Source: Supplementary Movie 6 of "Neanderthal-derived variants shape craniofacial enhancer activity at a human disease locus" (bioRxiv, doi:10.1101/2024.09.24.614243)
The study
The authors place the human enhancer EC1.45 (Peak1-2 region), or its Neanderthal version, in zebrafish embryos and ask where and when it is active and what its cells become.

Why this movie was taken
It is part of the lineage tracing. A Tg(ubi:loxP-AmCyan-loxP-ZsYellow) x Tg(sox10:mRFP) embryo was injected at the one-cell stage with enhancer-driven Cre. Cells that have expressed Cre, and their progeny, switch permanently from AmCyan (cyan) to ZsYellow (yellow). Labelling is mosaic, with some spurious switching expected. sox10:mRFP (magenta, membrane) marks neural crest and precartilaginous condensations. The field is in the developing lower jaw, around Meckel's cartilage. The living embryo is anaesthetised. Panels, judged by colour, left to right: yellow; magenta; yellow plus magenta, with a white arrow marking a place to follow; all three colours. Maximum intensity projections of confocal stacks, one per hour; the clock runs from 54 to 65 hpf (hours post fertilisation). Scale bar 20 µm.

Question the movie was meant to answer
Where are the yellow cells relative to the magenta cells, and does this change over time?

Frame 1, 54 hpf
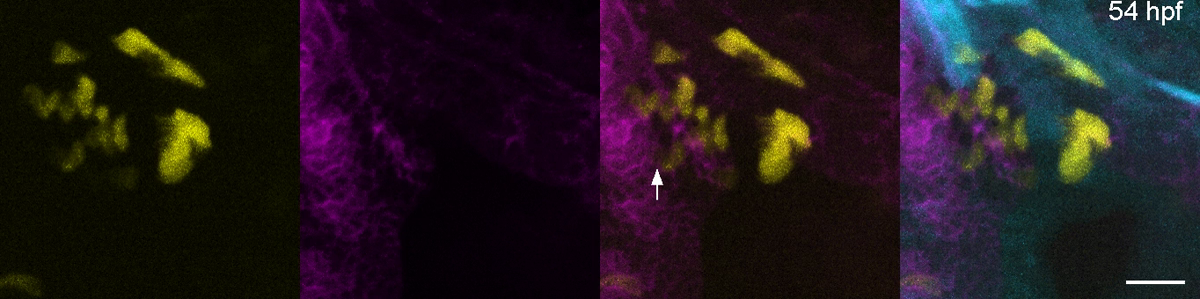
The embryo is building its lower jaw, where first-arch neural crest cells pack into condensations and, under Sox9, become the chondrocytes of Meckel's cartilage. In zebrafish generally, these cells intercalate into stacks from about 48 to 56 hpf and settle by 66 hpf (PMC4207671), so the movie opens late in that process. Enhancer-driven Cre leaves a permanent record: a ZsYellow cell, or an ancestor, once expressed Cre, but the enhancer need not be active now. The movie asks whether these cells sit in, beside or apart from the sox10:mRFP condensation, and whether that changes.

At 54 hpf the sox10:mRFP cells already form a dense mesh of membrane outlines, consistent with a packed precartilaginous condensation. About ten small, dimmer ZsYellow cells, each roughly 6–10 µm across, cluster along its margin, some overlapping mRFP; none is yet resolved at the arrow tip itself. Because this is a projection, overlap could mean shared identity or cells lying at different depths. Two much brighter ZsYellow bodies lie outside the mesh, one long and waisted, the other bent and lobed. Each could be one cell or several touching; they may be non-cartilage mesenchyme, another tissue or spurious switching. Unrecombined cells keep AmCyan, strongest in elongated strands that are possibly muscle or skin.

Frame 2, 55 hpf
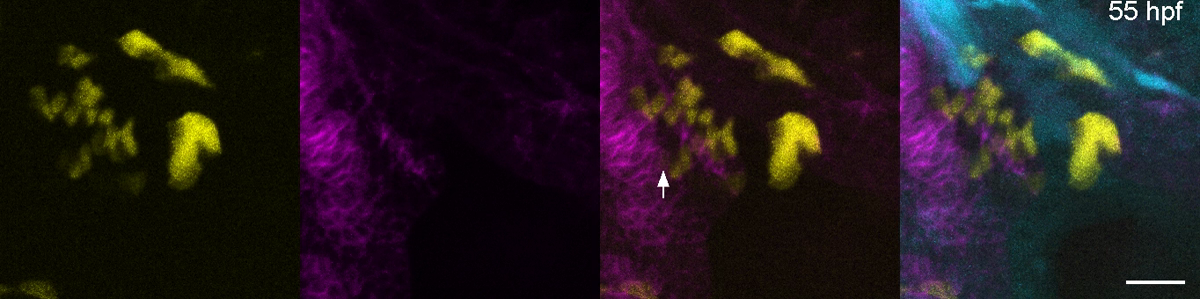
The labelled cells mostly hold their places this hour. The small ZsYellow cells keep their order and neighbours along the margin of the sox10:mRFP condensation, and they shift by only about 2–3 µm together with the two brighter bodies. That shared displacement fits jaw growth or slight drift of the embryo better than cell migration. Several small cells look more angular, with tapered ends, which could reflect mesenchymal cells adjusting their contacts, though a small change in viewing angle would look similar.

The mRFP outlines are crisper and in places form curved, near-parallel lines. This could be early alignment of prechondrocytes, but a shift in the sampled depth may explain it, since the AmCyan strand and the faint mRFP network far from the condensation also change. The bent ZsYellow body keeps its lobed shape and stays outside the dense mesh, with no sign of division or entry. The small cells' overlap with mRFP persists, but shared identity remains unproven.

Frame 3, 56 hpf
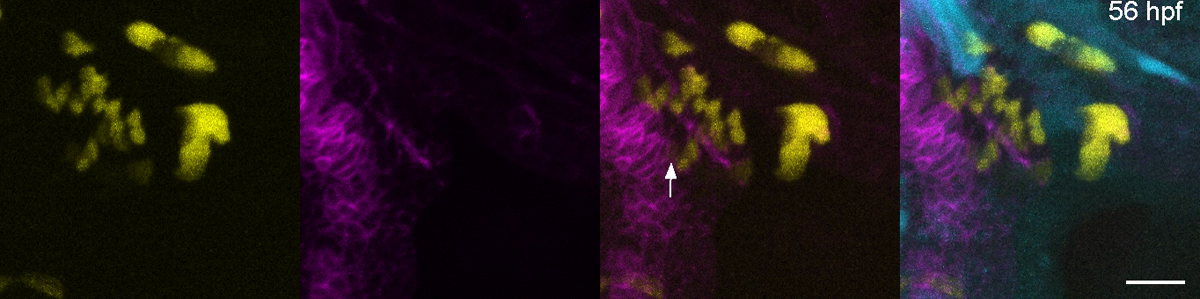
The sox10:mRFP condensation now looks more ordered. Its cells show longer, flatter outlines lying in near-parallel rows, and a sharper membrane line runs obliquely out from it beneath the small ZsYellow cells. Because this pattern has persisted for a second hour, early alignment of prechondrocytes becomes somewhat more likely, although a shift in sampled depth could still sharpen it.

The small ZsYellow cells remain a loose string along the margin, and most of their roughly 4 µm displacement is shared with the condensation and the brighter bodies. It partly reverses last hour's direction, which fits movement of the whole embryo better than steady growth. Within the string, two neighbours that touched an hour ago now have a narrow gap between them, and one looks pinched in the middle. This is probably contact remodelling or overlapping cells; nothing here establishes division.

The long ZsYellow body has dimmed at its waist, leaving two bright ends, which favours two abutting cells over one. The bent body broadens at one end but stays outside the condensation.

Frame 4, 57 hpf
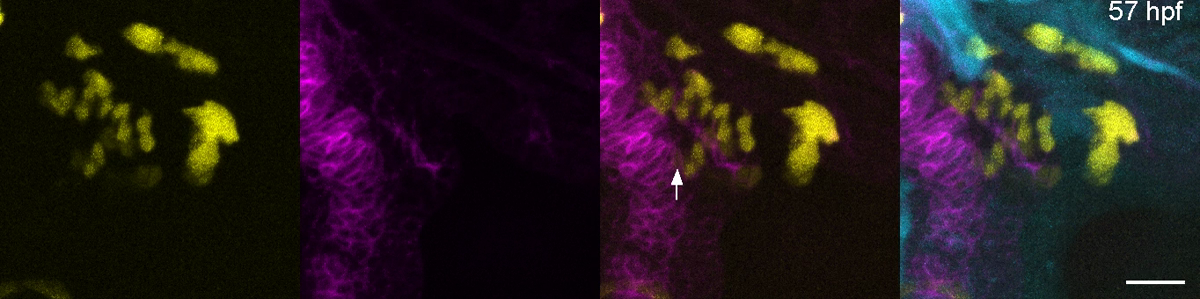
The condensation keeps its ordered state: sox10:mRFP outlines beside the arrow still form long, flat, near-parallel cells, while those farther along are rounder and more polygonal. A third hour of this pattern strengthens the case for early prechondrocyte stacking, perhaps more advanced in one region, although tissue angle could also create the difference. The oblique mRFP line now looks frayed or branched at its outer end, perhaps a neural crest cell process or glia on a nerve.

At the arrow tip, a very faint ZsYellow lobe is now distinct from the brighter small cell beside it, lying in a gap between mRFP outlines at the condensation's edge. No labelled cell has visibly moved there, so a resident cell accumulating reporter, or one coming better into the sampled depth, is more likely than entry.

The small ZsYellow cells keep their order at the margin, but clearer gaps separate several of them, so cells that seemed fused are probably distinct mesenchymal cells. The pinched cell remains joined, with no completed division. The small cells and the bent body shift together by about 3 µm, while the long pair moves only about half as far, suggesting a different layer, slight tissue rotation or its own shape change. Neither the bent body, now with a sharper point, nor the pair enters the condensation.

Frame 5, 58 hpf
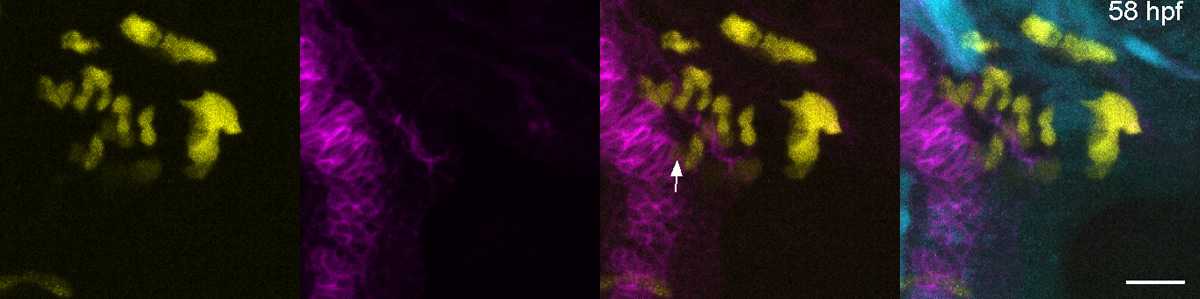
The labelled cells keep their places beside the sox10:mRFP condensation, while some of them remodel their edges. Small ZsYellow cells, bent body, long pair and condensation all shift together by about 2–3 µm. The direction has flipped back and forth from hour to hour, so embryo movement explains it better than jaw growth or migration. The pair lagged last hour but now follows, weakening the idea that it lies in a separate layer.

The bent body draws out one corner, on the side facing the condensation, into a longer, thinner point, probably a protrusion of a mesenchymal cell. Its dim lower end looks more distinct from the bright part, suggesting several touching cells. A thin dark cleft now separates the closely abutting long pair, supporting two cells. The pinched small cell still has not separated, so two overlapping or touching cells become likelier than division.

The faint ZsYellow lobe at the arrow is slightly brighter and stays between the same mRFP outlines, as expected of a cell already in place. In the condensation, flattened mRFP cells persist near the arrow and polygonal ones farther along. The oblique mRFP process now forks clearly at its tip beside a dim ZsYellow cell, favouring a neural crest or glial process over a tissue edge.

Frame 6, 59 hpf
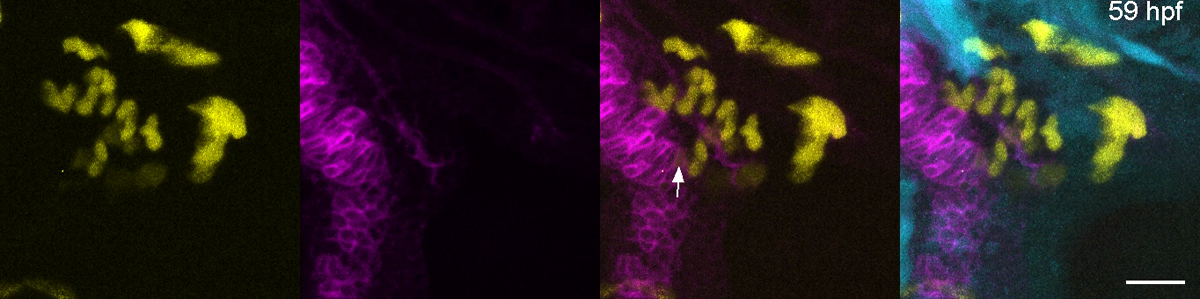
The ZsYellow cells still sit beside the sox10:mRFP condensation, changing shape and contacts more than position. Most of the roughly 2–3 µm shift is shared, again fitting drift. In the small group, one apparent cell now resolves into two rounded, touching lobes, and the cell nearest the arrow is more clearly constricted into two lobes. The previously pinched cell has instead lost much of its waist and gained a side corner, so that pinch now looks more like reversible shape change or overlap than division.

The faint ZsYellow patch at the condensation edge by the arrow tip is easier to see, and so are the dim cells beside the mRFP process. Their gradual gain over several hours could be reporter accumulating after recombination, but a shift in sampled depth could contribute. The patch has brightened between the same mRFP outlines, so entry is not shown.

The mRFP cells near the arrow keep their long, near-parallel outlines, consistent with continuing stacking. The bent body keeps its point, with a broader base, while its opposite corner rounds off, consistent with local edge remodelling.

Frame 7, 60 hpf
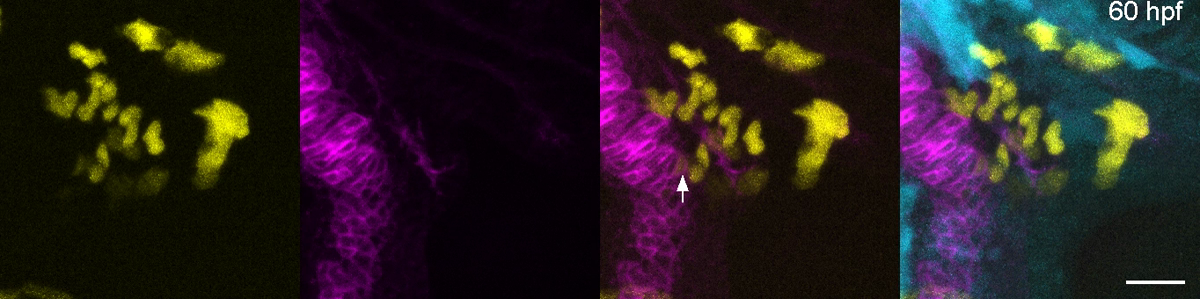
A ZsYellow cell within the edge of the condensation becomes convincing at the arrow. The faint patch, separable since 57 hpf, brightens by about a third this hour and fills a narrow space bounded on both sides by sox10:mRFP membrane, as expected of a double-labelled cell. ZsYellow build-up in a resident cell explains it best, helped perhaps by better sampled depth. No labelled cell is seen moving in from the string, and a dimmer strip still separates the patch from its bright neighbour.

The other ZsYellow cells stay outside and mainly loosen or reshape their contacts, with most of the roughly 1–2 µm shift shared. The long pair, which touched last hour, shows a dim cleft again, much like that at 58 hpf, so it is very probably two abutting cells. A small cell in the string has lost contact with its upper neighbour and rounded up. Beside it, the lobed cell is a smooth comma again, so its waist was not a division furrow. The constricted cell nearest the arrow remains two touching lobes.

The flat mRFP cells beside it stay long and near-parallel. In zebrafish generally, intercalating prechondrocytes almost never divide (PMC4207671), so a new labelled cell here more likely reflects reporter change than proliferation.

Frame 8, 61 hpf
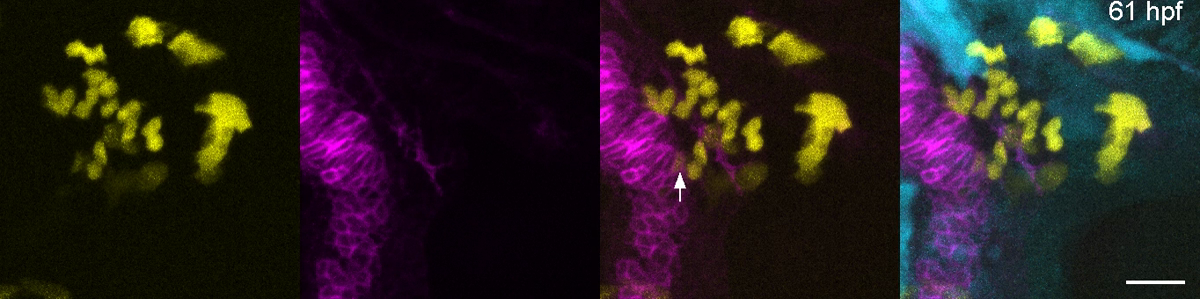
The labelled cells keep reshaping their edges without changing sides: the whole ZsYellow group shifts together by only about 1–2 µm, and no cell moves into the sox10:mRFP condensation. The bent body narrows its tapered corner into a slim, blunt finger pointing toward the condensation. Its persistence since 58 hpf makes a real protrusion likelier, probably actin-driven, though it has not reached the dense mesh. Both cells of the pair become more angular and a clear dark gap opens between them, strengthening the two-cell reading.

In the string, the detached small cell now nearly touches the comma-shaped cell, and a neighbouring cell's notch deepens; neither shows completed division. The oblique mRFP process keeps its forked tip, but the lengthwise branch looks longer and the sideways one shorter and fainter. That could be unequal growth and retraction by a living neural crest or glial process, or a branch tilting out of the sampled depth.

Flat, near-parallel mRFP cells persist beside the arrow. The ZsYellow patch holds its brightness between the same mRFP outlines, consistent with a resident double-labelled cell, though projection alone cannot prove it.

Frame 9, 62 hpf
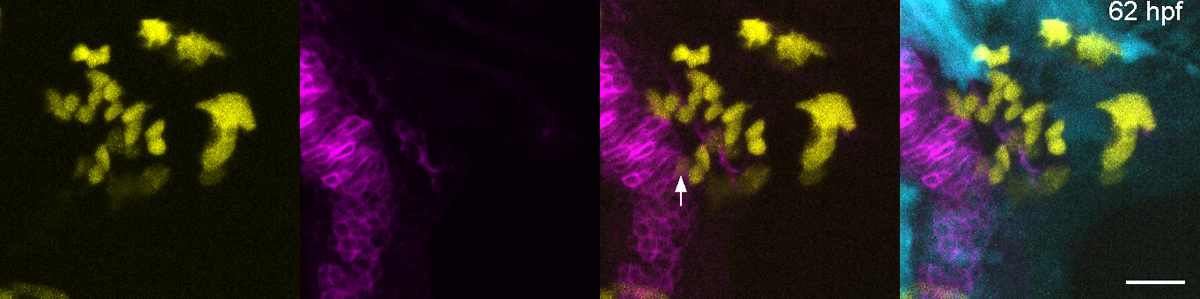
The labelled cells keep to the condensation's margin and adjust their contacts. The ZsYellow group shifts together by only about 2 µm, with no visible entry into the sox10:mRFP mesh. In the string, the small cell that had lost its upper neighbour stretches out and meets it again, while the comma-shaped cell regains a waist, so it may be two touching cells. These reversals fit mesenchymal contact remodelling better than division, though overlap in depth could contribute.

The bent body's slim finger becomes a broad-based point without clearly advancing, as expected of a dynamic protrusion rather than directed migration. One cell of the pair looks more spread and ragged and comes close to touching the other again, perhaps through similar edge activity.

The mRFP process keeps both tip branches, with the sideways one now stronger and the lengthwise one fainter, so their balance shifts while the fork itself persists. The ZsYellow patch by the arrow brightens slightly although the mRFP around it does not, so it is not simply mRFP signal leaking through. Stronger AmCyan over the condensation hints that depth is also changing.

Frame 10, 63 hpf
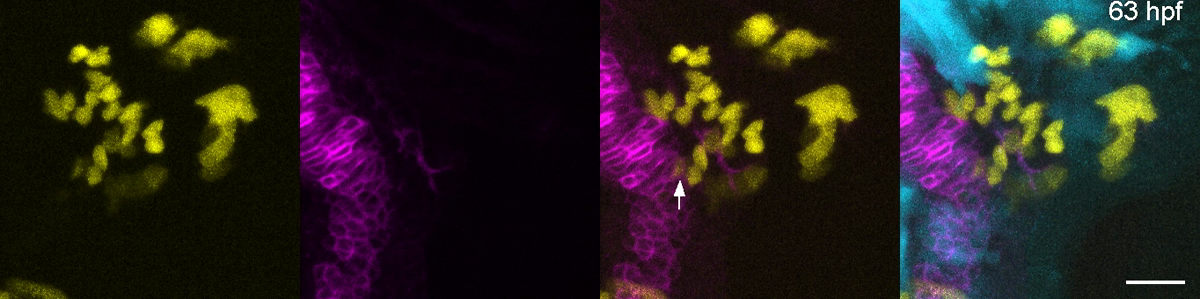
The ZsYellow cells stay beside the sox10:mRFP condensation, and their activity is again local reshaping. The shared shift is only about 1 µm, and no cell crosses the margin. The bent body keeps its broad point toward the condensation without advancing, while its opposite corner becomes blunter. A dim ZsYellow lobe now shows in the hollow of its bend, and the dim lower end remains. That adds support for several touching cells at different depths, though a thin sheet-like protrusion or a changed focal depth could also explain it. One cell of the pair rounds up, its ragged partner smooths out, and a clear gap reopens between them, as expected if the raggedness was transient edge activity.

The mRFP process still carries both tip branches, as it has since 58 hpf, so it maintains a fork whose arms vary in strength. Beside the arrow, the ZsYellow patch is the brightest yet, nearly twice its level at 59 hpf, and sits between two mRFP outlines even as the surrounding mRFP dims. Reporter accumulating in a resident double-labelled cell fits this best. The flat, near-parallel mRFP cells hold their arrangement, supporting stable stacking there.

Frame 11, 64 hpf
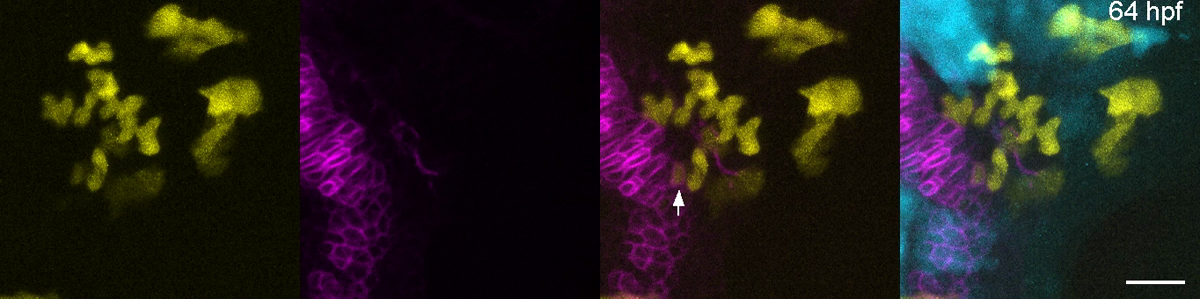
The jaw tissue tilts or turns slightly this hour, but the labelled cells keep their places beside the sox10:mRFP condensation. The condensation shifts about 2–3 µm one way, the ZsYellow cells touching it about 1.5 µm, the outer string cells hardly at all, and the bent body about 2.5 µm the opposite way. Such a smooth gradient across the field is more simply a tilt or rotation than migration, and no cell enters the mesh.

The bent body sharpens its condensation-facing corner into a thin spike while its opposite corner rounds up, as expected if a cell extends one edge and retracts another. The pair rejoins across a broad contact and two outer string cells come to touch, though overlap from the tilt could mimic both. The cell nearest the arrow keeps only a shallow constriction, again arguing against division.

The mRFP process now looks nearly unbranched, with an isolated remnant where the lengthwise branch ran, probably through fork retraction or a branch leaving the sampled depth. At the arrow, mRFP membrane now visibly rings the ZsYellow patch, strengthening the case for a double-labelled cell at the condensation's edge. Flat mRFP cells remain near-parallel, consistent with maintained stacking.

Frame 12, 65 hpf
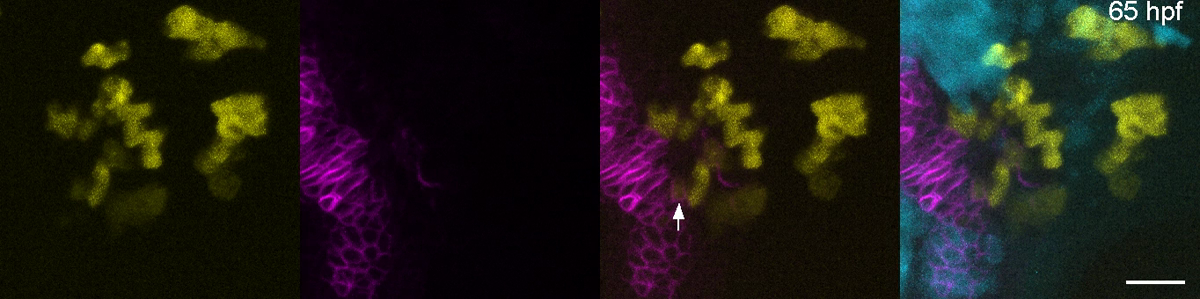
The whole jaw region shifts further this hour than before. The sox10:mRFP condensation, the ZsYellow cells beside it and the bent body all move about 4–6 µm in broadly the same direction, while the separate outer pair moves about 5 µm nearly at right angles. Neighbours keep their order, so tissue drift with tilt explains this better than migration. Blurrier, dimmer cells and newly visible dim ZsYellow patches suggest the sampled depth changed too, so shape changes now carry less weight.

The bent body's spike shortens to a blunt corner, as expected of a transient protrusion, and a dim hollow beneath its broad part again favours several touching cells. The pair stays joined. The mRFP process is short and faint, probably partly out of the sampled depth.

The flat mRFP cells remain near-parallel despite the shift, supporting stable stacking. Over these 11 hours, most ZsYellow cells stay beside the condensation, like perichondrial or other mesenchyme, with no clear entry or division. The exception is the cell at the arrow: its ZsYellow dims with everything else but remains ringed by mRFP. It is probably a double-labelled cell of the condensation that brightened in place, although projection leaves that short of proof.

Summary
The lower jaw builds Meckel's cartilage from neural crest cells that condense and become Sox9-dependent chondrocytes; in zebrafish generally they intercalate into stacks at about 48–56 hpf and settle by 66 hpf (PMC4207671). Enhancer-driven Cre permanently converts cells to ZsYellow, recording past activity in a cell or its ancestors. At 54 hpf the sox10:mRFP condensation is a dense, poorly resolved mesh, with small ZsYellow cells along its margin and brighter ones farther out. From 56–57 hpf, flat, near-parallel mRFP outlines appear near the arrow and remain to 65 hpf, while cells farther along stay polygonal. This fits late stacking, although sampled depth also affects clarity. Most ZsYellow cells keep their order and remodel contacts and edges; the outer pair opens clear gaps at 61 and 63 hpf and rejoins at 64. The bent body extends and withdraws a corner between 58 and 65 hpf. Meanwhile a faint ZsYellow cell emerges at the condensation's edge by the arrow, separable by 57 hpf, convincing at 60 and brightest at 63. Most displacement is shared and changes direction, so it looks like drift, with tilt at 64–65 hpf. No division or entry is clearly visible.

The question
Most ZsYellow cells lie beside the sox10:mRFP condensation, the small ones next to its margin and the bright ones clearly outside, and that arrangement changes little. This matches another embryo of the study, where enhancer-driven GFP also lies next to Meckel's cartilage over these hours. As the condensation's border sharpens, early overlap with diffuse mRFP mostly disappears. What changes is one cell at the arrow. Its ZsYellow roughly triples from 57 to 63 hpf between two mRFP outlines that ring it visibly by 64, while the condensation beside it stays unlabelled. It is still brightening after 60 hpf, when surrounding mRFP is falling, so leakage from mRFP does not explain it. No cell moves in from the string. The best reading is a sox10-positive cell at the edge of the cartilage whose reporter becomes visible in place. Other ZsYellow cells brighten too, so changing depth may contribute, and projections cannot prove double labelling or show final fate or when Cre acted.

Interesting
1. Polygonal mRFP cells beyond the stacked region look larger and more clearly outlined at 65 than at 57 hpf (median outline about 29 against 21 µm², roughly ten cells or fewer, most of the change in the last two hours). They could be enlarging as they mature, or form a zone, such as a presumptive joint, that rearranges little. Confidence is low, because depth changed in those hours. Volumetric segmentation with a col2a1a reporter and matrix stain would test this.

2. The arrow cell may belong to a peri-condensation population that also yields chondrocytes. In mouse limb, mesenchyme around the condensation produces both chondrocytes and perichondrium (PMC10267520). Confidence is moderate that the cell is double-labelled and low on its origin, since it could have been inside the condensation throughout. Single optical sections from before 54 hpf, with photoconversion of margin cells, would separate recruitment from late reporter build-up.

3. An mRFP process among the ZsYellow string keeps a forked tip around a dim ZsYellow cell (58–63 hpf), its arms varying in strength, then becomes short and faint. It could be glia following a nerve, or a neural crest cell contacting labelled mesenchyme. Confidence is moderate that it is a cell process, low on its identity. Neuronal and glial reporters (such as elavl3 and mbp or foxd3), imaged as full stacks, would distinguish these.

